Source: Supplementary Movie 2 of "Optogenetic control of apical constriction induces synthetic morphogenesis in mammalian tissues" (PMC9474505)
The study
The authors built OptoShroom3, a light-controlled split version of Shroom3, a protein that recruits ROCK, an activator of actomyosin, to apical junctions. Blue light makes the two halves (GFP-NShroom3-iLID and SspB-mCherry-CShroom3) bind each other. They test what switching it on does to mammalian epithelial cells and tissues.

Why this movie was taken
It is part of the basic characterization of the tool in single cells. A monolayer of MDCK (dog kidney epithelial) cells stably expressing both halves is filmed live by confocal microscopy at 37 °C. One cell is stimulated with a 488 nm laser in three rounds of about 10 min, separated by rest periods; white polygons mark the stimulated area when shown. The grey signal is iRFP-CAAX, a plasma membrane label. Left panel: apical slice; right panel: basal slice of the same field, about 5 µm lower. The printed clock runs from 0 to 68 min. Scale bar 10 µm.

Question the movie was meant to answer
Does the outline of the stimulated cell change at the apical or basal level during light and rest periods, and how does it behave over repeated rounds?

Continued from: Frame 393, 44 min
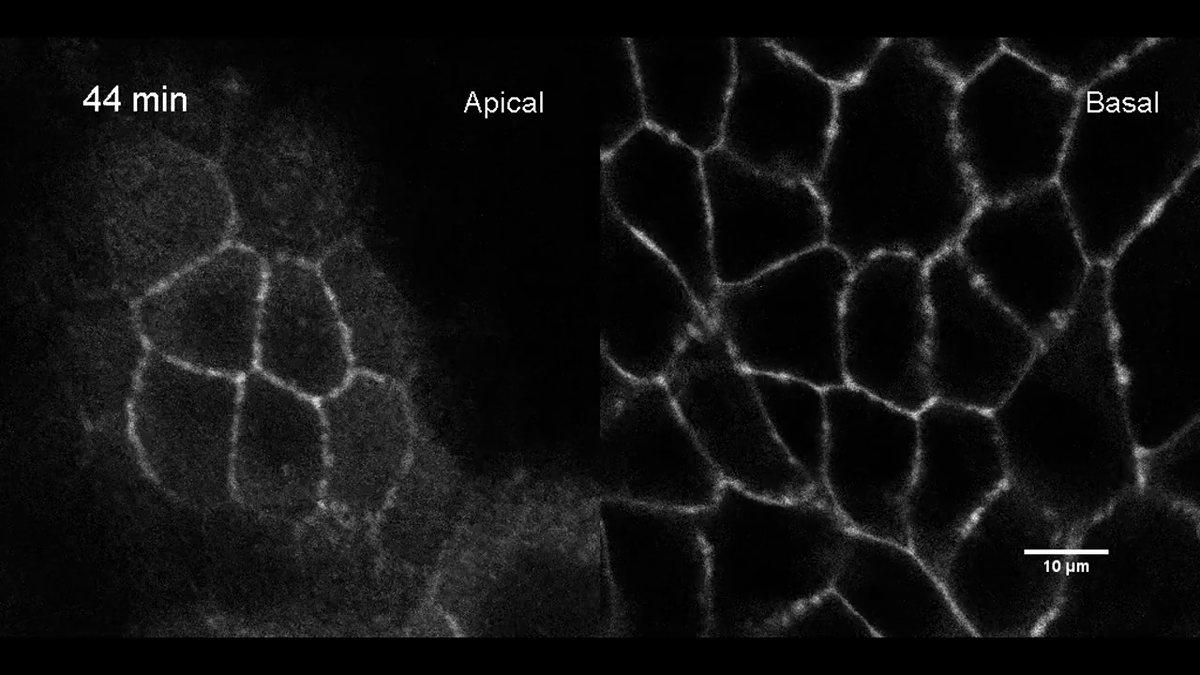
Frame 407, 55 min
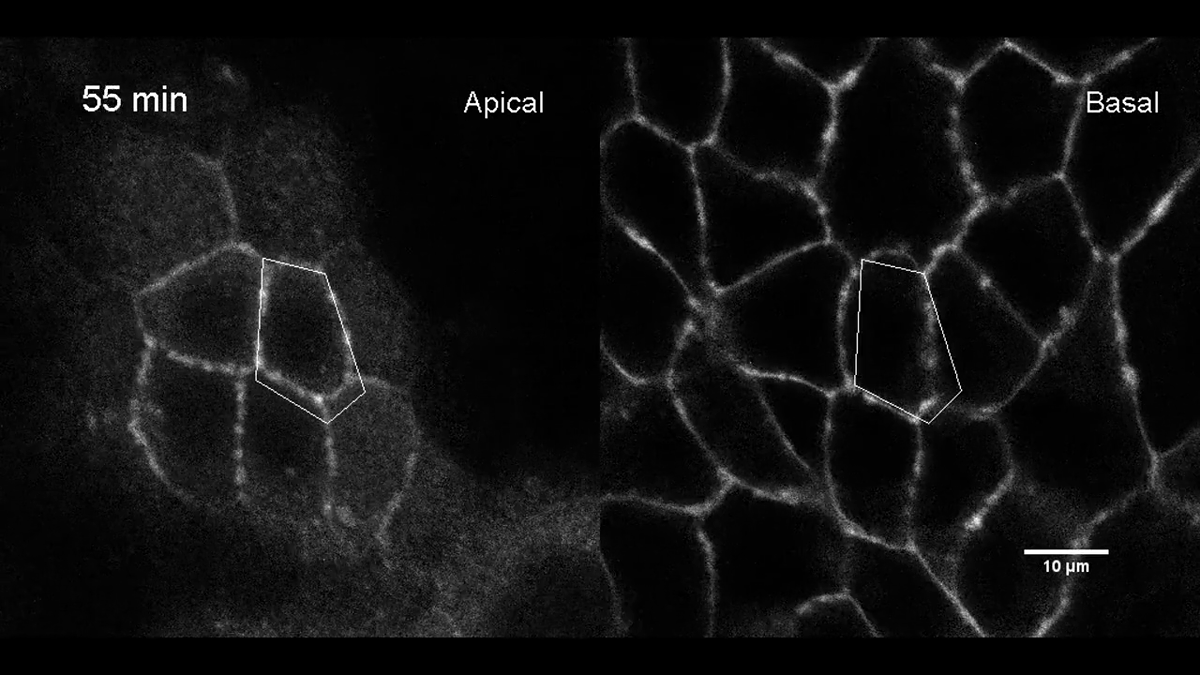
The stimulated cell finishes relaxing, then enters its third light period and constricts again, more weakly; this is still the replay. Its apex grows from about 142 to 151 µm² by 48 min as the right-hand contact eases outward, and recovery has almost levelled off. Light is marked from 50 min, and by 55 min the apex has lost about 10% of its area, against about 16% after the same delay in the first round. Because this comparison uses area, sheet drift does not account for it. Rebuilt Shroom3 may be recruiting less ROCK, or the apex may start nearer its limit; a membrane label cannot distinguish these.

At the base, the contact between the right and lower-right neighbours fades from about 48 min, before the light, and is still faint at 55 min. That membrane is probably tilting or remodelling independently of this pulse. A distant, unstimulated vertex also shifts by nearly 2 µm, mostly before illumination, reinforcing that basal rearrangement is ongoing. The stimulated cell's own base widens by about 4–5% with the light, a smaller version of its earlier pulses.

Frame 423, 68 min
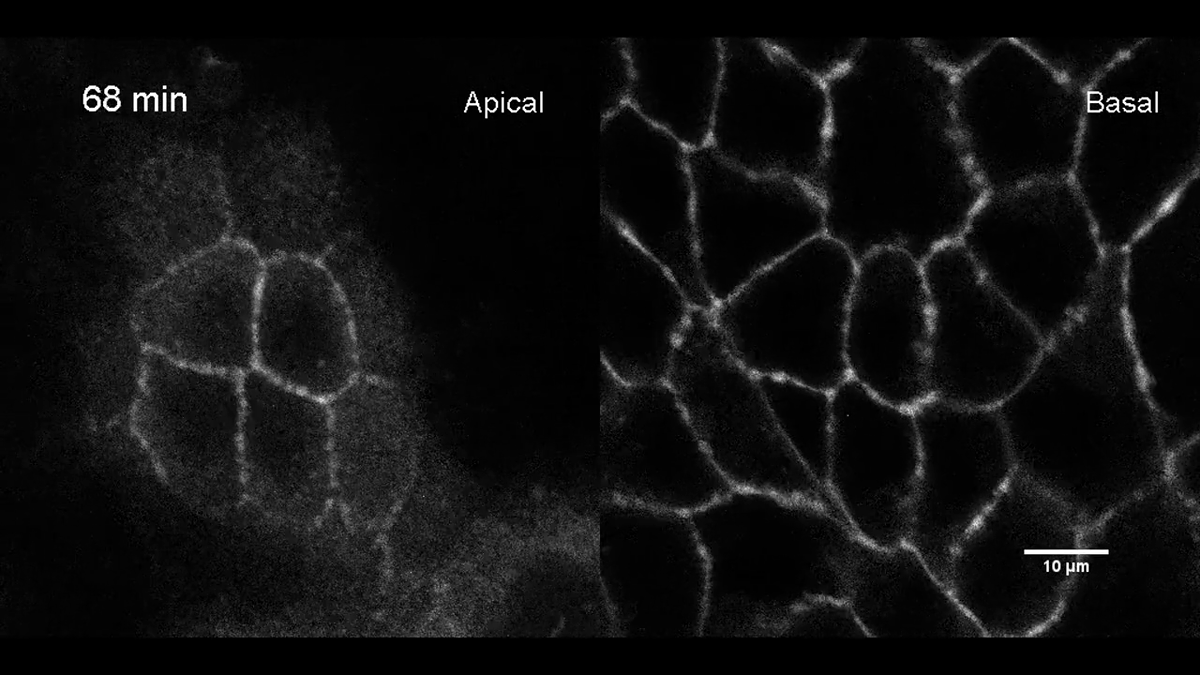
The stimulated cell completes its third light period and relaxes its apex mainly sideways; this replays the earlier ending, so it adds timing but no new response. The apex changes little from 55 min while light is still marked, up to 59 min. The outline is gone by 60 min, when the apex is at its smallest for this round, about 132 µm². Opening shows by 62 min and adds about 30 µm² by 68 min as the right-hand contact bows outward by about 1 µm. A repeated lag of about two minutes fits ROCK and myosin activity decaying after iLID reverts. The lower corner slides sideways but scarcely returns downward, so release is again uneven, perhaps because the neighbours below resist or that junction has remodelled.

The cell's base narrows from about 173 to 157 µm² as the apex re-expands, so the base shares the light's timing with opposite sign. The basal contact between the right and lower-right neighbours, in contrast, becomes more distinct again by about 57–61 min, starting before light ends, which argues against a simple link to the pulse. A distant basal vertex also shifts by 2 µm or so, pointing to ongoing rearrangement of the sheet.

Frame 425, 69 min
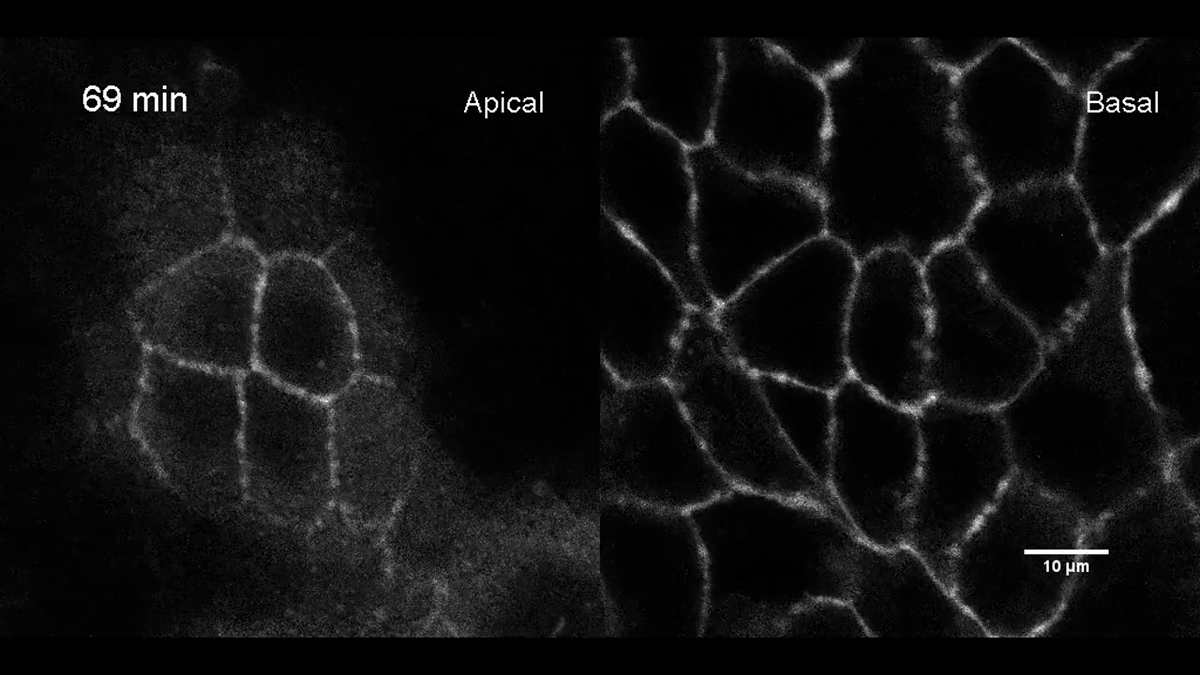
The stimulated cell nearly holds its relaxed shape: over this last minute its apical outline grows by only 1–2%, close to measurement scatter, and its base does not measurably change. Relaxation has therefore become slow, but the apex was still gaining about 2 µm² a minute over the preceding few minutes, so it is not shown to be complete. That fits low residual myosin tension nearly balanced by the neighbours' pull. The lower apical corner still does not return, so the incomplete release there stands.

The two levels also show the cell's shape in darkness. The apex spans about 11.5–12 µm across its middle, against roughly 9.5–10 µm at the base. The left contact leans by only about 1 µm between levels, whereas the right one lies about 3 µm farther out apically, so that lateral membrane leans outward as it rises. Its basal section is broad and diffuse in its lower half, which partly reflects this lean. During constriction the same membrane stood more upright, because the apex moved in while the base moved out.

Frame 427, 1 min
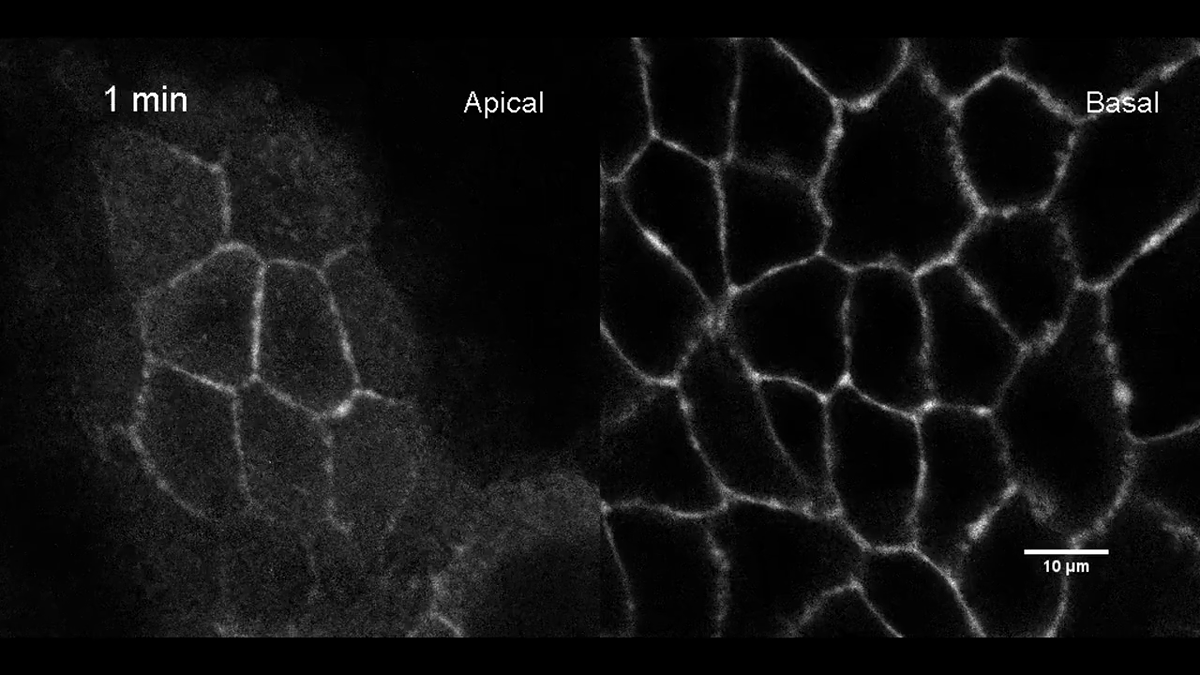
The stimulated cell is back at its unstimulated baseline because the movie has looped again: the clock passes from 69 to 0 min, and nothing measurable moves by 1 min. This jump is not a relaxation.

Compared with this start, the cell ended the hour with nearly the same apical area (about 167 µm² here, 163 µm² at the end). The incomplete recovery I described therefore applies to the lower corner, not to the apex as a whole. The cell instead became rounder and wider across its middle, from about 10 to 11.5 µm, probably through junction remodelling and the neighbours' pull.

The right lateral membrane leans outward by a little under 2 µm midway at baseline, about two-thirds of the final value, so that lean was not simply fixed resting shape. Its lower half leans about 3–4 µm at both times yet is somewhat sharper here, so lean alone does not explain the later basal blur. The base ended about 5% larger than here. Unstimulated cells beyond the right neighbour also broadened basally, consistent with ongoing rearrangement of the sheet.

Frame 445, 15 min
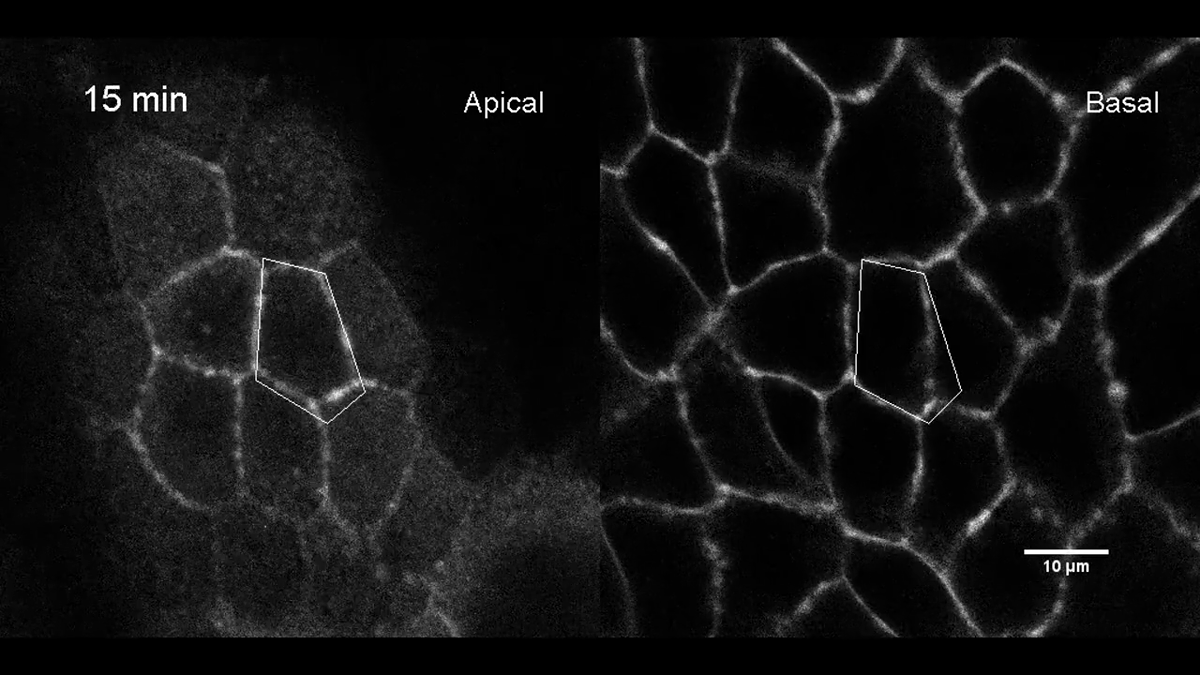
The stimulated cell moves from rest into its first apical constriction again; this is the opening replayed, so it is not another response. It does show that the border does not shorten evenly. Between 10 and 15 min the lower corner pulls upward by about 1 µm, the border facing the lower neighbour shortens from roughly 9.4 to 8.3 µm, and the left contact shortens by about 2 µm without moving sideways, whereas the short lower-right contact stays near 6 µm. The junction that seems to resist, on the left, is thus contracting along its length.

The short contact between the left and lower neighbours also shrinks, from about 3.4 to 2.5 µm, after holding steady through rest, and the left neighbour's apex loses about a tenth of its area. Tension from the stimulated cell's belt may be reaching these borders, or the left neighbour may be receiving some light and contracting itself; some refocusing could contribute.

The cell's basal lower corner does not follow, and its base as a whole widens, mainly through its upper half, by about 8%.

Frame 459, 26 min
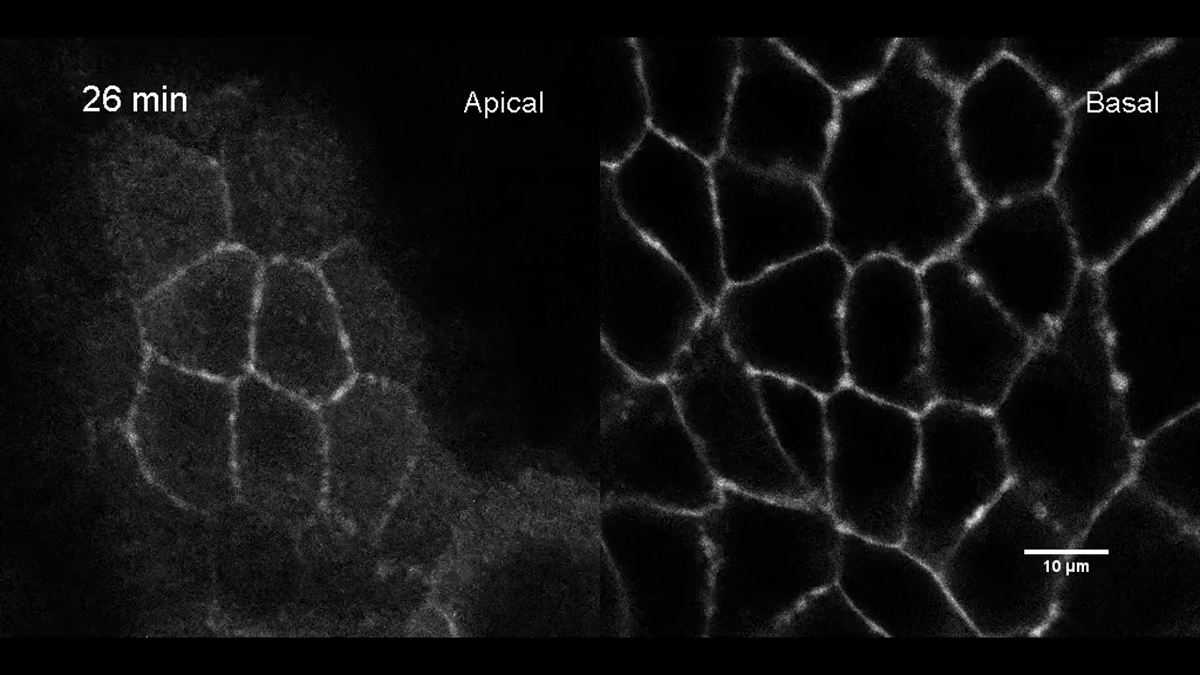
The stimulated cell completes its first apical constriction and relaxes in darkness; this is the same replay, so not a new response. The contraction is continuous but slows: about two-thirds of the area lost from 10 min had gone by 15 min, and the rest goes by 20–21 min. The border facing the lower neighbour shortens only a little more, from about 8.3 to 7.7 µm, while the right-hand vertex keeps moving inward and lower apical width falls from about 12 to 11.3 µm. A belt whose rising myosin tension increasingly meets resistance from its neighbours would slow in this way.

Relaxation, visible by 23 min, restores part of the width, lengthens the lower border to about 8.7 µm and lengthens the left contact by more than 1 µm, while the lower-right contact stays near 5.6 µm. Recovery thus returns dimensions without every junction retracing its path, probably through residual tension or remodelling. The contact between the left and lower neighbours stays near 2.5 µm, so it does not simply report transmitted tension, although the left neighbour's apex as a whole reopens in step.

The cell's basal lower corner holds, while the base goes from widening to narrowing as the apex turns.

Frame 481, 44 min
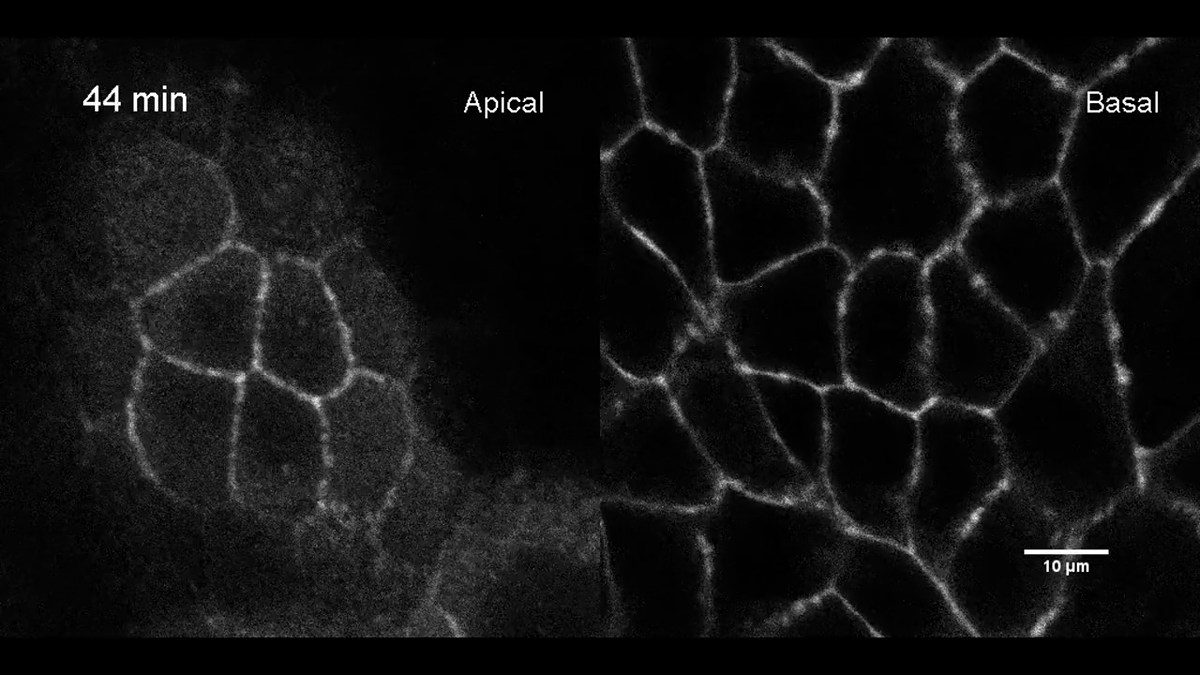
The stimulated cell goes through its second apical constriction and about half of its relaxation; this is the replay again, so it is not a new response. Its border with the lower neighbour does most of the yielding: roughly 8.8 µm before light, near 7 µm by 37–39 min, and back to about 8 µm by 44 min. The adjoining lower-right contact shortens less, from about 5.8 to 5.1 µm, and is mainly carried inward. Myosin pull may be stronger on the lower border, or that junction may resist less. The lower border shortens and the right-hand vertex moves in together.

The constricting cell's apical haze dims and only partly returns, as would happen if the cell grew taller or its apical surface domed. The left neighbour's haze dims and partly returns too, and the lower neighbour's stays dim, whereas more distant apices keep theirs, so a focus change of the whole field is unlikely; a shared height change within this group is possible.

The cell's base pulses the other way: mid-height basal width grows from about 10 to nearly 11 µm by 40 min and is returning by 44 min. Apical constriction thus turns a cell that was about equally broad at both levels at 29 min into one broader below.

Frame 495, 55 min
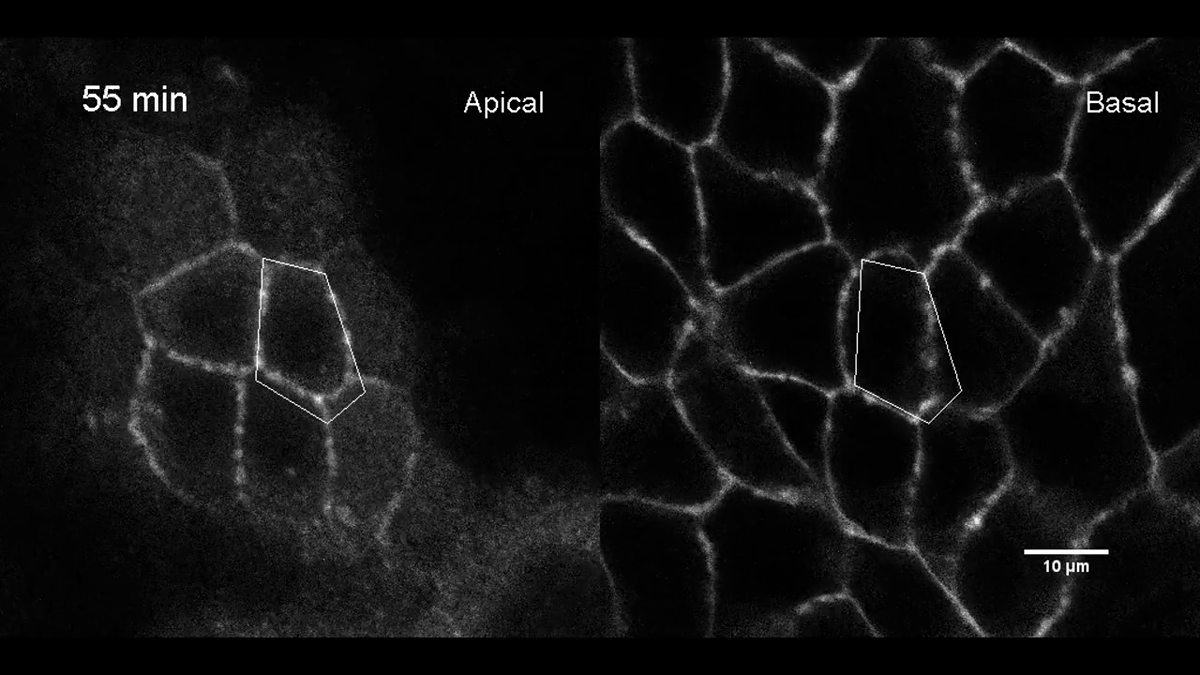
The stimulated cell finishes its second relaxation and enters its third light period, in a replay that adds no new response. By 47–50 min its border with the lower neighbour is back to 8.5–8.8 µm, its length before round two though still below the 9.4 µm it had before any light. Its lower-right contact does not recover and stays near 5 µm. In other epithelia, repeated mechanical inputs make shape changes partly irreversible at each step through junction and cytoskeleton remodelling (PMC8061695). Something similar could leave slightly less border to contract here, although residual myosin tension would look the same.

The outline is shown from 50 min, and within five minutes the apex loses about a tenth of its area while the lower border shortens only to about 8.3 µm. The third response is therefore present early, but smaller and less focused on the lower border than before.

At the base, the stimulated cell widens by about 4–5% as its apex narrows. The right neighbour's base has been growing steadily both before and after light appears, so its bulging outer contact need not be a response to this pulse.

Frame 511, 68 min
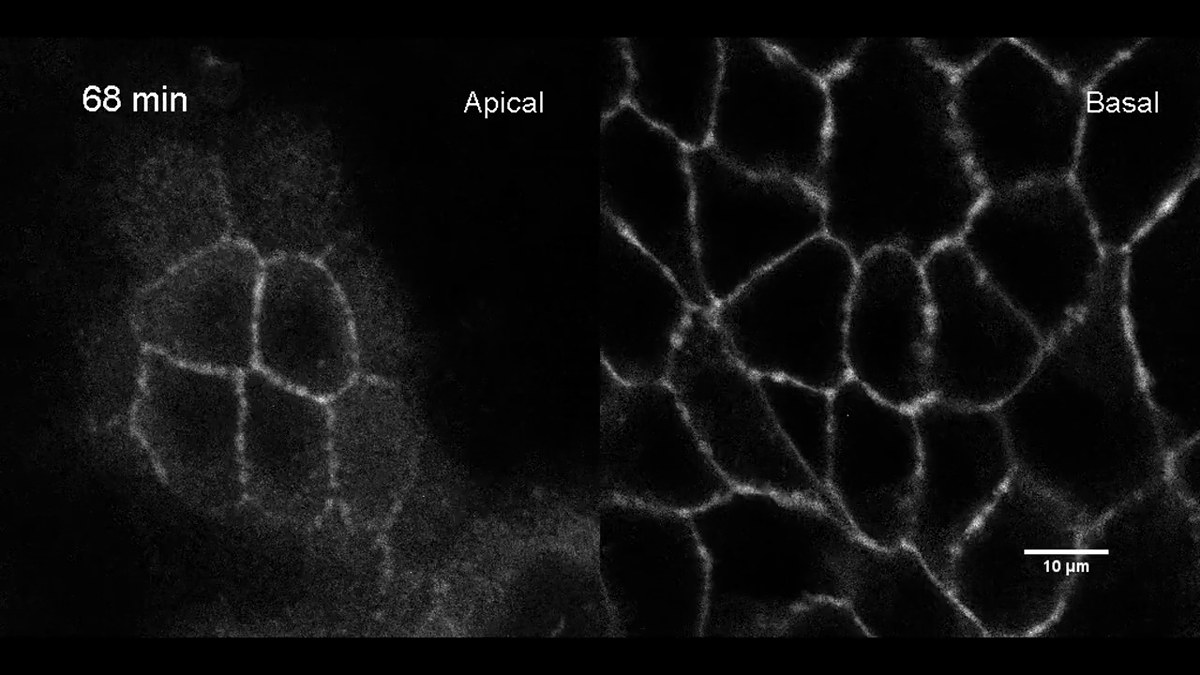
The stimulated cell holds its third, weaker constriction until light ends, then relaxes by lengthening its border with the lower neighbour; this is the replay again, so it is not another response. That border eases from about 8.3 µm to 7.9 µm by 59–61 min, then reaches roughly 9.3 µm by 68–69 min as its lower-right end slides outward. The right-hand contact bows out too, and the apex becomes rounder. Falling myosin tension on the belt would produce this. The border regains its length from before any light, so the earlier shortfall was not a lasting loss of junction; residual myosin activity or slow yielding explains it better.

The short lower-right contact stays at 4–5 µm, shorter than at the start of light, so some remodelling probably persists there.

The cell's base narrows as its apex widens: its left contact moves inward by about 0.5 µm and its area falls by nearly a tenth. The apex again becomes the slightly broader end, as it was before any stimulation, though less markedly.

